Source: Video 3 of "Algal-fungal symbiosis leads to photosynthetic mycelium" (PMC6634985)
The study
The authors grow a marine alga, Nannochloropsis oceanica (Noc), together with a soil fungus, Mortierella elongata strain AG77 (cleared of its endobacteria), and examine their physical contact, nutrient exchange and growth over short and long co-culture.

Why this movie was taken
It is part of the light microscopy of long-term co-cultures. Aggregates of alga and fungus co-cultured for over 2 months in flasks were filmed alive on a Leica DMi8 inverted microscope with differential interference contrast (DIC). For viewing, flask-grown aggregates were placed in glass-bottom dishes in a thin layer of semisolid medium (0.25% agarose) to immobilise them. No stain is described for this movie; algal cells look green by their own colour and are about 2-3 µm across. The layout is four videos side by side (2 x 2), showing four groups of hyphae, all labelled "AG77 & Noc"; there is no single-species control panel. The methods describe these as real-time videos, not time-lapse. No clock or scale bar is visible in the frames supplied, and whether focus or stage was moved is not stated.

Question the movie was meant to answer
What do the hyphae look like after long co-culture, and where are the algal cells relative to them?

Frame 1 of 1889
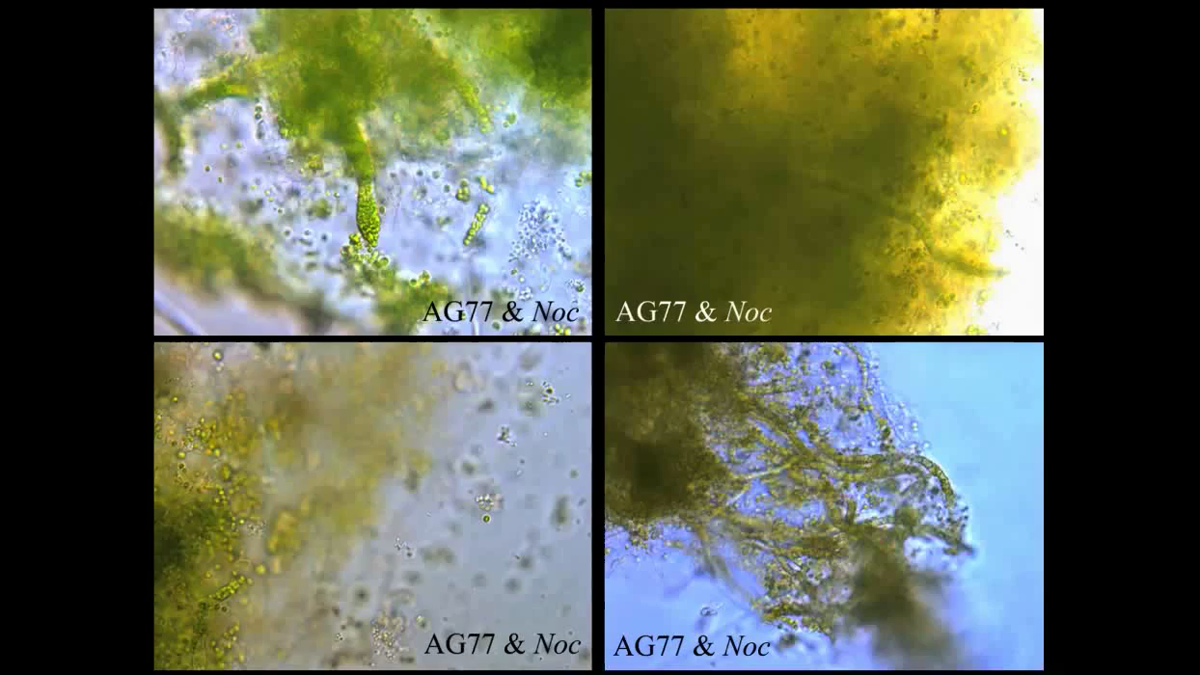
The system is a two-species aggregate more than two months old. *Nannochloropsis* is a walled, single-celled photosynthetic alga whose chloroplast pigment marks it without any stain. *Mortierella* is a soil fungus that grows by tip extension as tubular hyphae, typically with few cross-walls, and absorbs organic carbon from its surroundings. Close contact could let fixed carbon pass to the fungus and nitrogen or other nutrients pass to the alga. The movie probes what the hyphae become after this long association, and whether algal cells lie around, on or within them.

At this moment the fungus forms the scaffold and the algae crowd it: hyphae emerge from dense, pigmented masses, while only scattered algal cells lie detached. In the first group, one hypha ends in a swollen tip, about three algal diameters wide, packed with round, pigmented bodies of about algal size, with similar cells clustered just outside it; a short, separate segment nearby looks equally full. In the fourth group, pigmented strands run through an open mesh beside paler hyphae, so the association is uneven. The packing within the hyphal outline suggests algae inside, but a tight surface coat could look similar in one focal plane. The colourless granule clusters are probably debris, fungal contents or bacteria.

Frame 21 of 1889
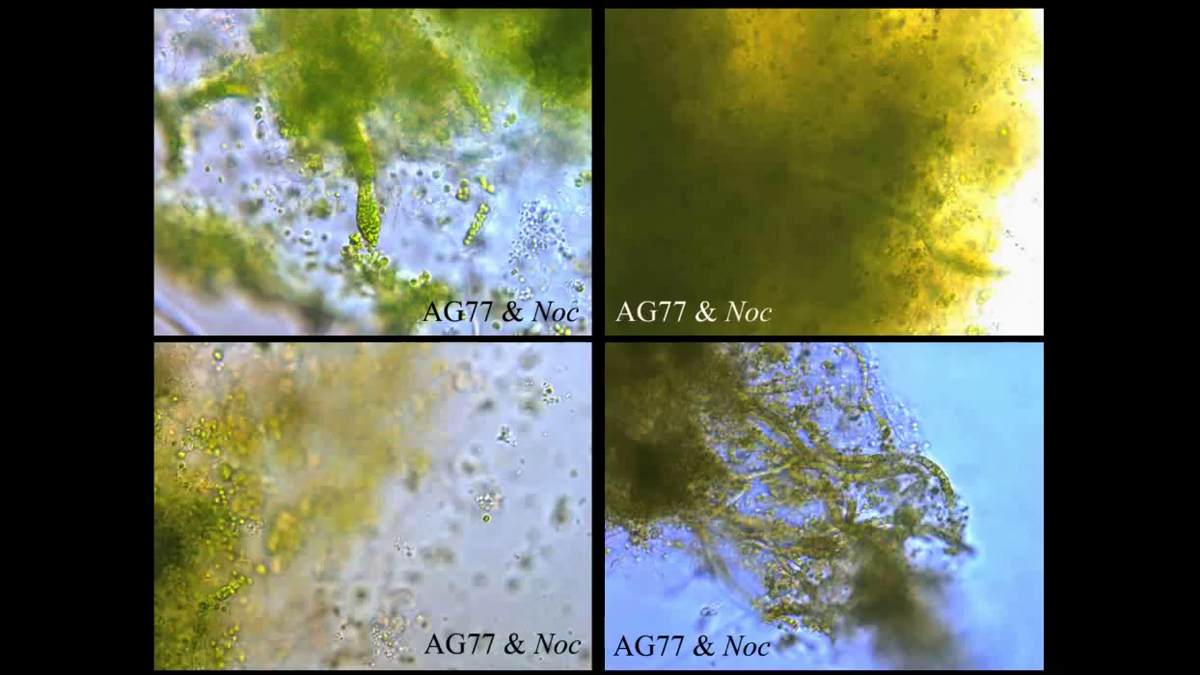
Both partners hold still while one component does not: the colourless granules of the first group jiggle individually. The packed bodies in the swollen tip, the algae outside it and the detached cells shift by less than a tenth of a pixel over sixteen frames, whereas the granules wander by about half a pixel, roughly 0.2 µm if the algae are 2-3 µm across. Such small, undirected steps fit thermal motion of loose particles, such as bacteria or lipid droplets, in a fluid pocket; they do not look like swimming.

The stillness of the detached algae fits *Nannochloropsis*, which is known to lack flagella, held in soft agarose. In real-time filming, twenty frames probably cover about a second, far too short to show hyphal extension or algal division. The third group's sudden brightening, in one step, is not a pigment change.

No bulk cytoplasmic streaming carries the bodies along the packed hypha. That could mean they are wedged tightly inside, that this segment is no longer actively transporting, or that they are fixed to its surface, so the inside-or-outside question stays open.

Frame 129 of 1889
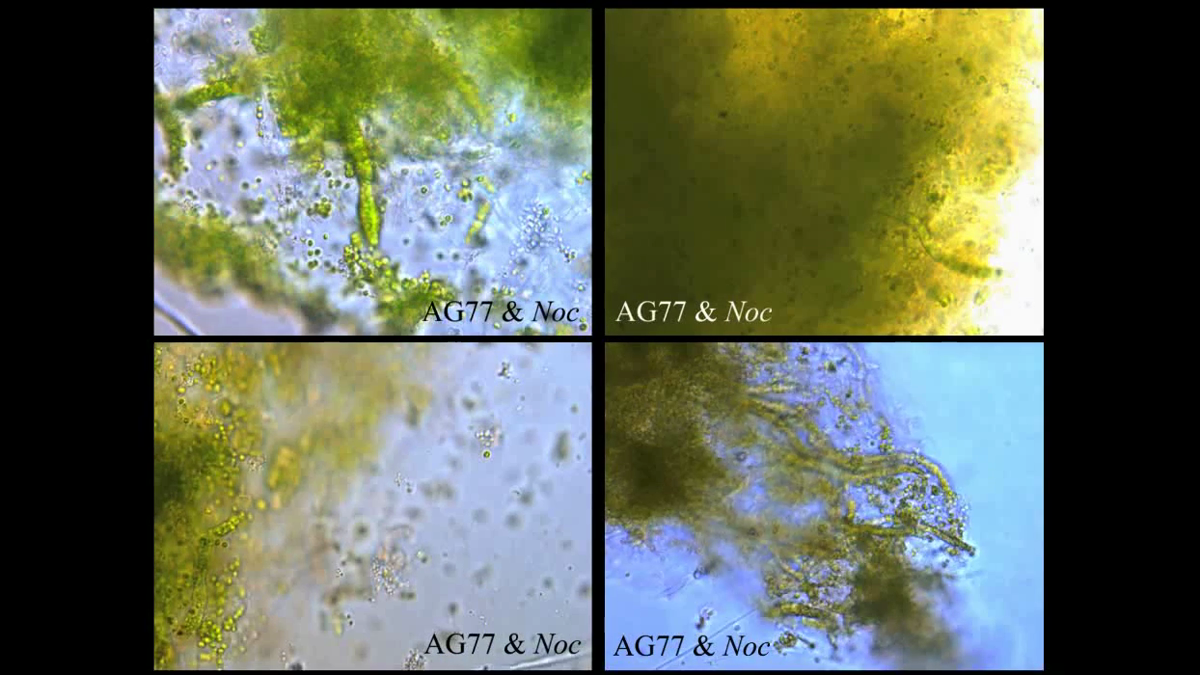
The aggregate keeps its architecture over these few seconds. The changes come from a different depth being in focus and, in the third group, from the field shifting as a unit, not from growth or algal movement.

In the first group, the separate round bodies of the packed tip blur into a continuous pigmented column, while detached algae beside the hypha sharpen. Around the swollen tip the pigment still stops at a fairly smooth edge, with a few algae standing out singly against its flank. A thick outer coat would be expected to leave many cells bulging along that edge at some depth, so this modestly favours algae inside the fungus, although blur can also smooth an outline.

In the fourth group, a blunt, straight hypha at the mesh margin now shows pigment along much of its length, and in the second a short pigmented filament emerges more clearly from the dense mass. Pigment-bearing filaments therefore recur across groups. In the third, the rod-shaped row of algal cells keeps its compact alignment, which suggests a hyphal segment holding them; its travel is the stage's and says nothing about attachment.

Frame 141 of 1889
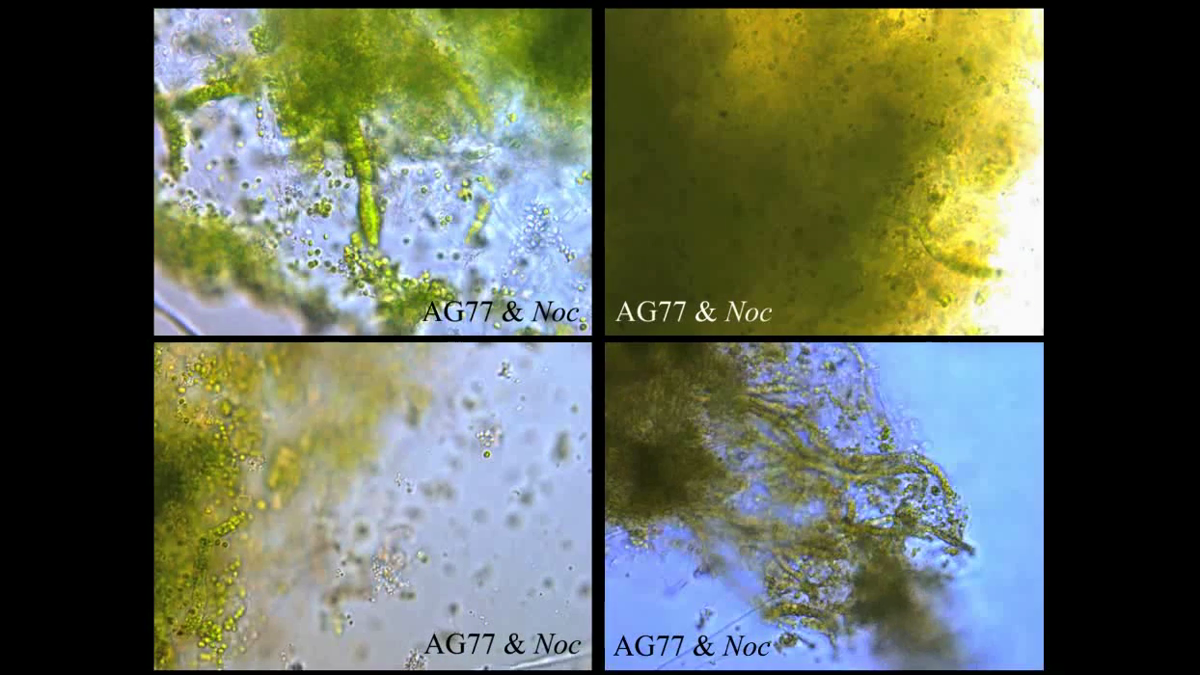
The aggregate did not visibly reorganise: no hypha extended, and no algal cell entered, left or moved along one. At real-time speed these twelve frames probably cover less than a second, so they cannot test growth or uptake.

The fourth group is seen at a slightly different depth, while its parts stay in register. The curved hyphae at the mesh margin remain pigmented strands, and small round cells in the loop beneath them stand apart, so algae probably occupy the spaces between hyphae as well as the hyphal outlines. The blunt hypha at the edge blurs and its pigment becomes harder to make out, so my earlier reading of pigment along much of its length is less secure.

In the first group, the packed hypha keeps its pigmented column and fairly smooth edge, with loose algae still crowded at its tip. That remains compatible with algae inside, without adding a new test of it.

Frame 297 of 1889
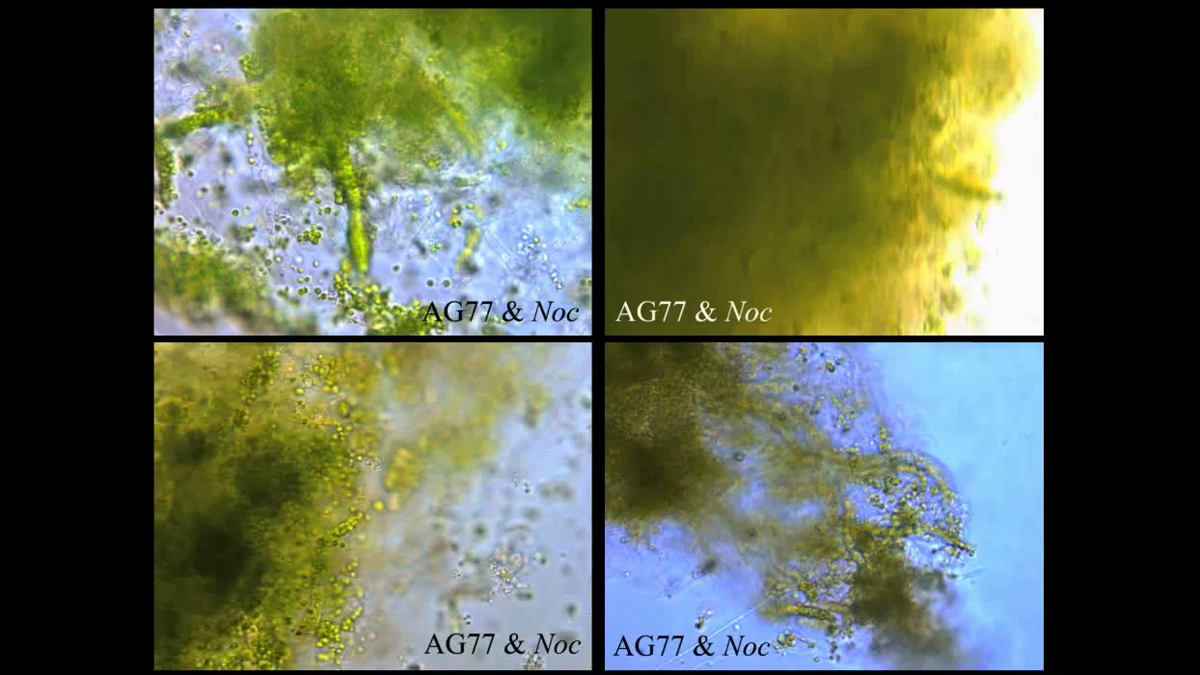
The aggregate itself stays put; over these few seconds the stage and focus move and bring more of it into view. In the third group, the view slides toward the interior, where algae and probably hyphae merge into a mass thick enough to block most of the light. Its darkness therefore reflects depth and pigment rather than dying cells. Algae become individually distinct at its looser rim, where the short rod of aligned cells keeps its shape. Colourless granules and detached cells travel in step with that rod, so the movement is the stage's. The rod's compact alignment still suggests a hyphal segment holding the cells, but does not prove it.

In the fourth group, a new focal depth separates round algae within the marginal loop and shows pigment again along the blunt hypha's end, partly restoring that reading. The first group's packed hypha keeps its narrow outline, with no visible streaming or release of cells.

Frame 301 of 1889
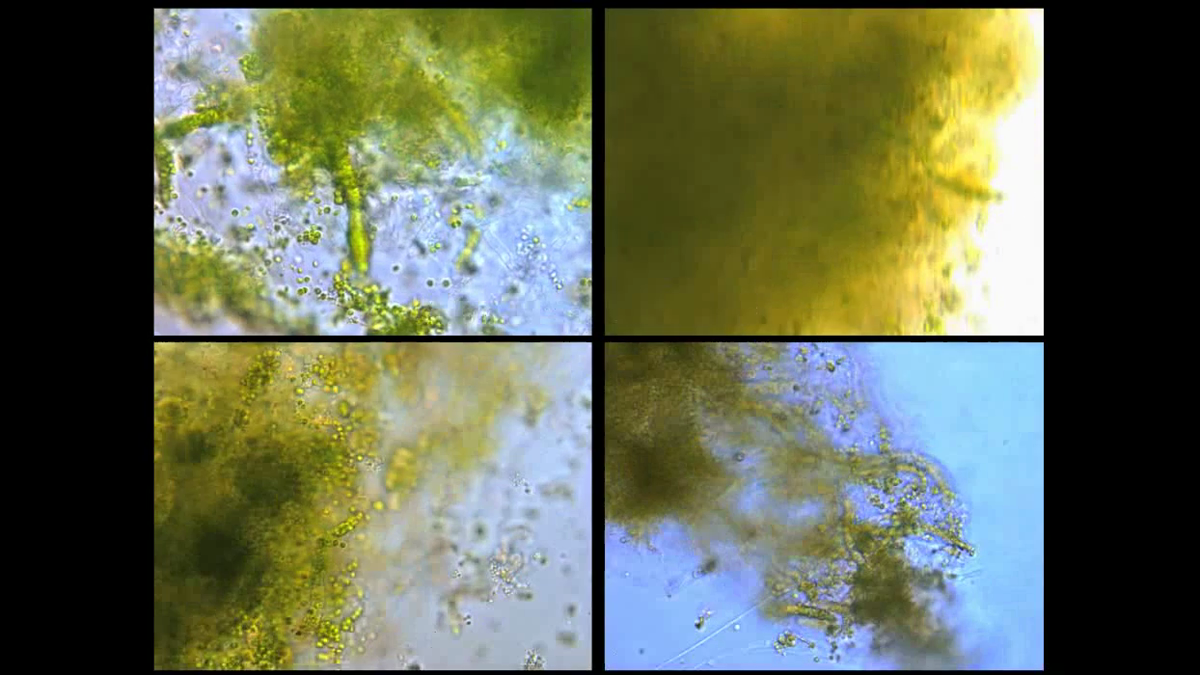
The aggregate did not visibly change: over what is probably a fraction of a second, no hypha lengthened and no algal cell moved along, into or out of one. The packed hypha of the first group, the rod of aligned cells in the third and the marginal loop of the fourth all hold their form. The slight lightening of the thick mass in the second group is too quick and uniform to be a pigment change.

The first group does offer a useful internal comparison. Beside its short, pigment-filled segment lie pale, straight-walled tubes, probably hyphae, with no pigment inside. Colour is therefore not a general property of this fungus after long co-culture; it most likely comes from algae, and only some hyphae carry them. The colourless beads nearby, some in a short chain, are still unidentified. They could be fungal contents, lipid droplets or emptied algal walls.

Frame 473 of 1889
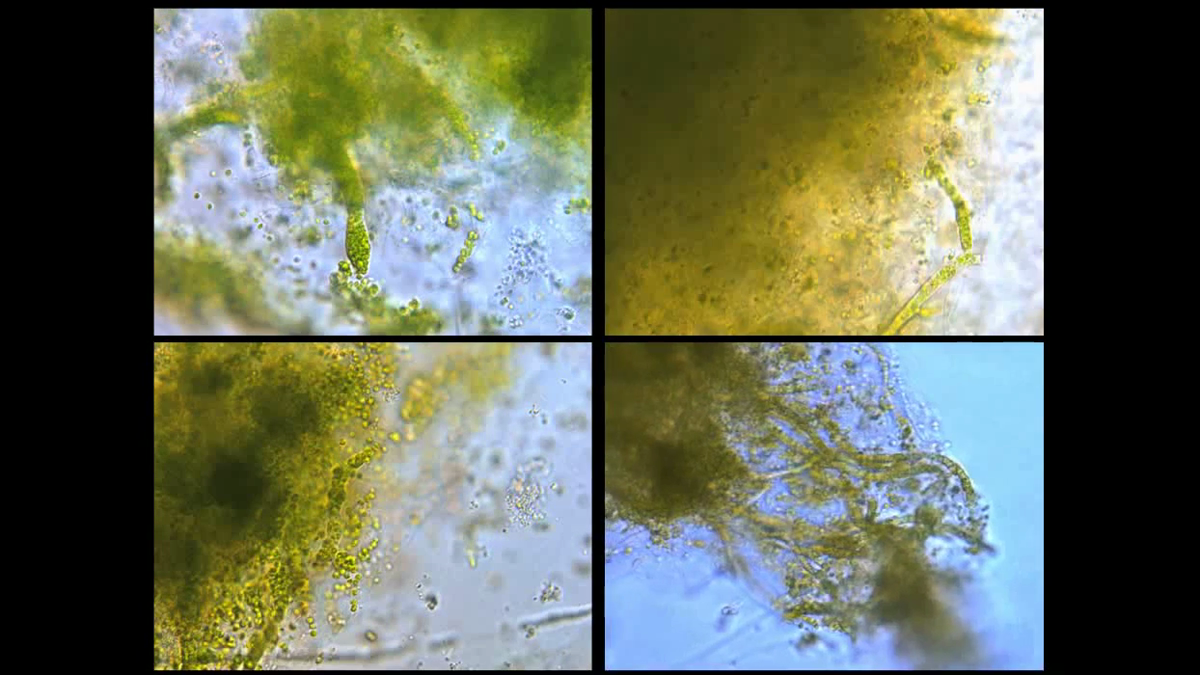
The fungus again holds still while focus and stage travel through the aggregate, showing that pigment-filled hyphae are long and recur across groups. In the second group, a bent hypha, or two meeting or crossing, comes into view at the rim of the mass. Its granular pigment lies between nearly parallel edges, most clearly in the lower arm, as expected if algae fill a tube.

The first group gives the better test: its swollen tip resolves into discrete, closely packed bodies within a smooth outline, while algae just beyond the tip bulge individually. That contrast strengthens the case for algae inside the hypha, though it does not show how they entered or whether they are alive.

In the fourth group, the marginal loop continues into pigmented strands reaching back to the dense mass. The third now includes a colourless filament, probably an algae-free hypha, again suggesting uneven colonisation. No body visibly enters, leaves or streams along a hypha.

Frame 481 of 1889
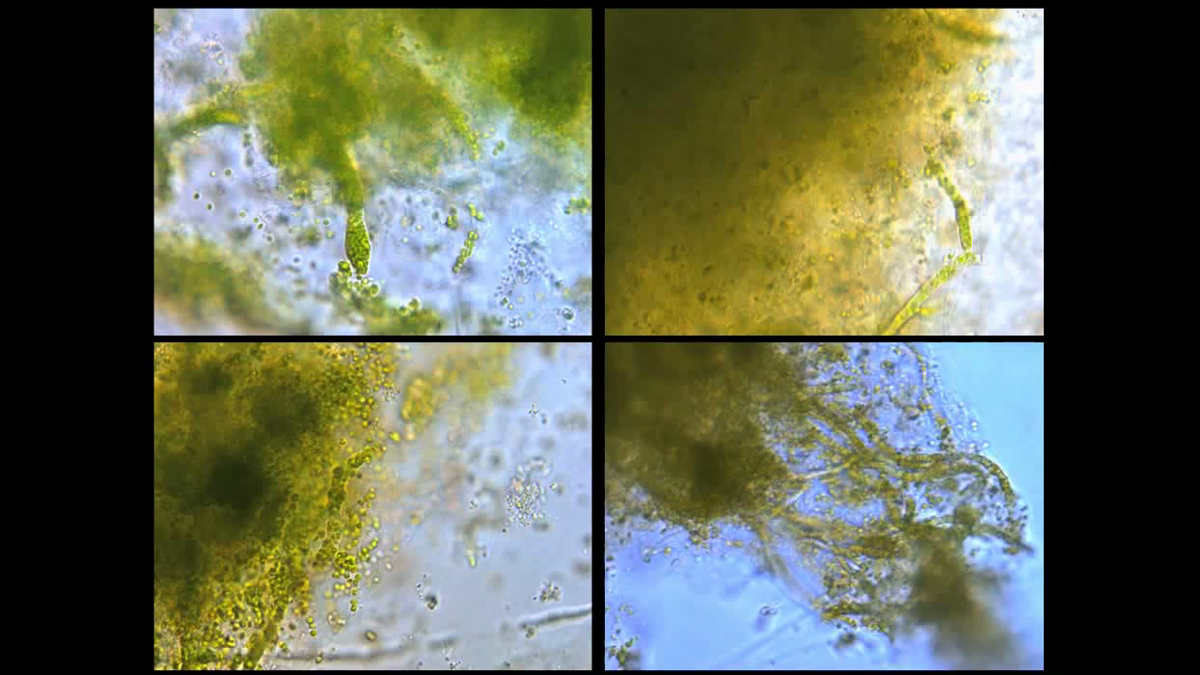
The aggregate did not visibly reorganise. In the fourth group the dense mass, the mesh, the marginal loop and an isolated colourless clump all move the same distance together, so the stage moved and no hypha grew or bent. The other three groups stay in place. At real-time speed this is probably a fraction of a second, so it says nothing about extension or uptake.

The fourth group does show uneven colonisation at close range: thin, pale filaments, probably algae-free hyphae, cross directly beside broader strands filled with granular pigment. Sharing the same crowd of algae therefore does not give every hypha the same load; hyphal age, width or wall condition may matter, though that is a guess.

In the second group, a small pigmented bump projects from the otherwise even edge of the lower arm. It could be an alga stuck to the outside or a short side branch, so surface attachment and internal packing may occur on the same hypha.

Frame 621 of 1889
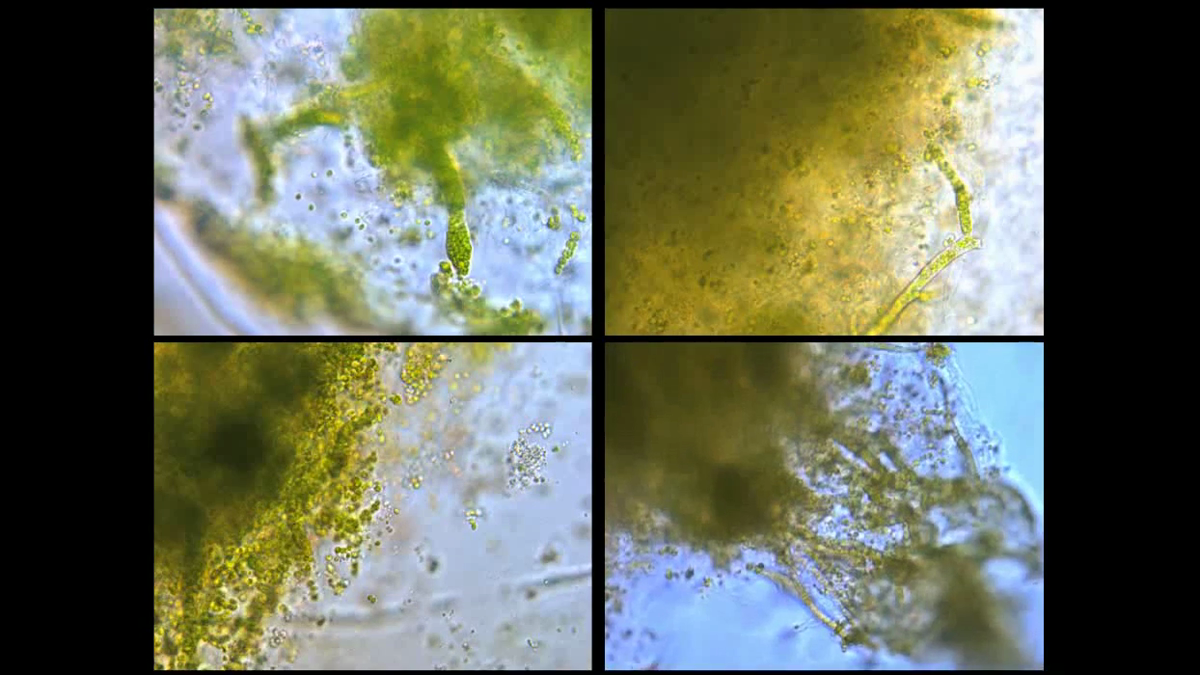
The aggregate keeps its structure while a shift in focus makes the second group its clearest evidence for algae inside a hypha. The lower arm now shows two sharp, pale edges, probably the fungal wall, with pigmented granules between them. The granules are looser here than in the tightly packed upper arm, and near the bend a short, nearly colourless stub extends past them. A tube that is only partly filled is hard to explain by an outer coat of algae, so filling probably varies along a single hypha. The small bump on its edge persists, still either a side branch or an attached alga.

In the first group, stage movement reveals more of a bent, pigmented strand joined to the dense mass, while the packed tip and the algae outside it keep their arrangement. In the third, a blurred pigmented patch resolves into separate round algae with no evident tube around them, so algae also cluster outside hyphae. No growth, streaming or uptake is visible.

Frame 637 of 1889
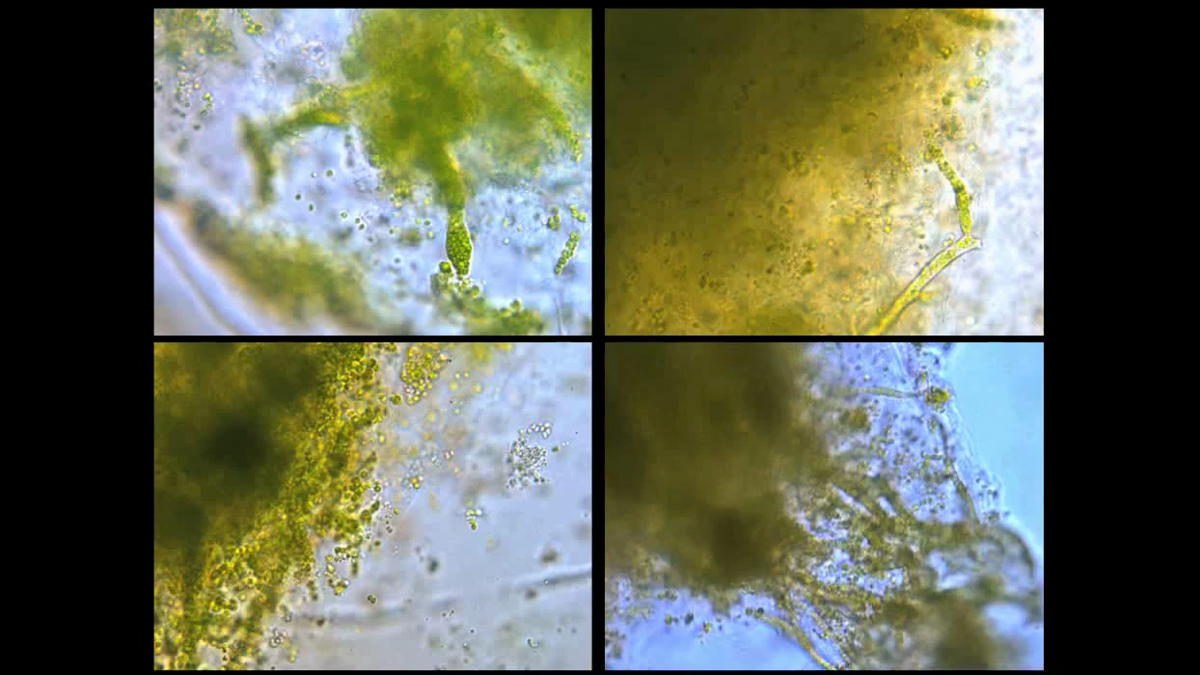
The aggregate did not visibly reorganise. In the fourth group, mesh, loop and dense mass slide steadily together as the stage moves, so no hypha grew or bent in what is probably less than a second.

The newly exposed margin shows the other side of the association, with algae held outside hyphae. A slender, fairly straight filament, probably a hypha, runs from the dense mass to a compact, rough-edged clump of pigmented cells, near where other thin filaments pass. The filament is only faintly coloured, without the coarse packed bodies seen in the first group's swollen tip. Algae therefore probably gather on hyphae or where they cross, perhaps held by surface adhesion or a shared matrix, though overlap in depth could mimic contact.

In the second group, the lower arm keeps its pale edges around pigmented contents while the side bump blurs slightly with focus, leaving branch or attached alga unresolved.

